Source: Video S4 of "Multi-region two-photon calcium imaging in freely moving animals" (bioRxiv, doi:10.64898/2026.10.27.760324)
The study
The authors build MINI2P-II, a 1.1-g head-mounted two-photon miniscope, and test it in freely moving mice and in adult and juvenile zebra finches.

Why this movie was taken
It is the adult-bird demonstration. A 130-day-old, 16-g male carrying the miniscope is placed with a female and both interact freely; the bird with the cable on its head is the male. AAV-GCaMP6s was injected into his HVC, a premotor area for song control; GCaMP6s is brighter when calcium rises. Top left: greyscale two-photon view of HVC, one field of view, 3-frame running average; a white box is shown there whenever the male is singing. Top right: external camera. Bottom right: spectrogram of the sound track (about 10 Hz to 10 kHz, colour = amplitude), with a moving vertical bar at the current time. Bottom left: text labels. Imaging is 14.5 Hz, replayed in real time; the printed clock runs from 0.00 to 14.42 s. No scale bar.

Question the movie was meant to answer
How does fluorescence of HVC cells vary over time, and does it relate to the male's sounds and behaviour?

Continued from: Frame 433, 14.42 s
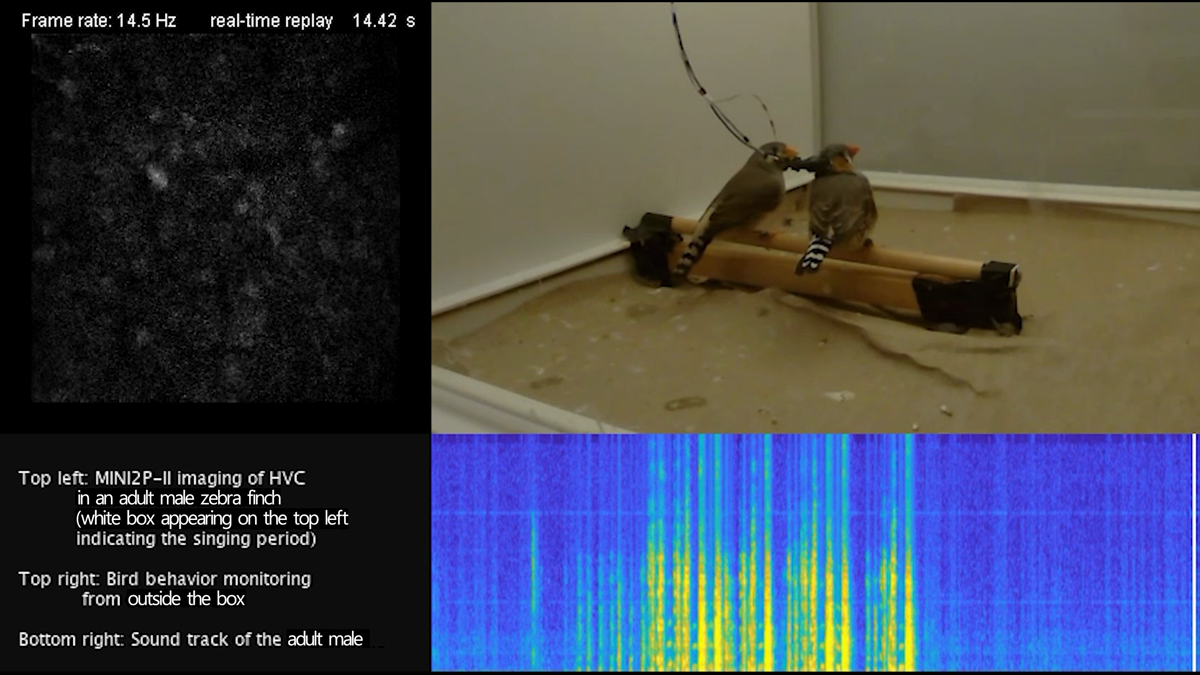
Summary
HVC helps pattern a male zebra finch's song. In other work, its neurons fire brief, time-locked bursts that drive the vocal organ and breathing through RA, while interneurons fire more densely. GCaMP6s reports these events as slower calcium rises.

HVC was dim at 0.00 s and stayed quiet as the male turned beside the female. He leapt to the perch around 2.0 s; scattered somata brightened and the diffuse background began to rise. Recruitment spread through the weak, probably introductory sounds (2.9-4.0 s), including a multipolar neuron with visible dendrites at 3.36 s.

At dense song (about 4.06 s) the introductory cells faded as the background climbed to about four times rest. The male then repeated a similar syllable group, with its loud syllable near 5.1, 6.35, 7.5 and 9.0 s. One set of cells rose at restarts (near 5.9, 7.0 and 8.45 s), another at phrase endings (near 6.6, 8.1 and 9.35 s), while the background dipped in each pause. After song ended near 9.15 s, separate somata brightened in silence, then most signal decayed, nearing baseline by 11-12 s.

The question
Largely yes, for this bout. HVC fluorescence varies cell by cell and tracks singing at two levels. The diffuse background, probably neuropil and out-of-focus cells, rises with the approach and song and dips when sound pauses. Individual somata rise at particular points, and some do so at the same point in successive repeats (6.72-9.52 s). Head turns before and after song, and the female's closeness, produced no such population response.

The link is not exclusive, because cells also rose in silence (9.52-10.01 s and 11.97 s). Only three or four repeats are available, GCaMP6s and averaging blur timing, phrase endings often came with head movement, and the first background step coincided with the leap. Focal shifts and display saturation limit single-cell readings. The evidence is correlational and does not show that these cells cause the sounds.

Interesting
1. Several introductory-note cells rose again at motif restarts, while two ring-shaped somata rose at three phrase endings in a row. They may mark the start and end of the motif. I am fairly confident of the repetition, less so of its meaning, since the repeats are few. Align many motifs to syllable onsets, with head motion as a regressor.

2. One soma rose only after song, from about 9.45 s, and a cell active in song fired again near 9.75 s. Decay cannot explain this. In other work, RA-projecting HVC neurons include cells active only around song and cells active both in and around it (PMC6592689). Movement or social input remains possible. Align many song endings, with and without a female.

3. The background rose about fourfold and dipped by about a seventh to a fifth at pauses. It may report dense interneuron firing and neuropil, which the sparse somata miss. I am confident of the change, not its source. Axon-excluded GCaMP, labelled interneurons and a static reference fluorophore would help; the same labels with retrograde tracing could also class the multipolar neuron.

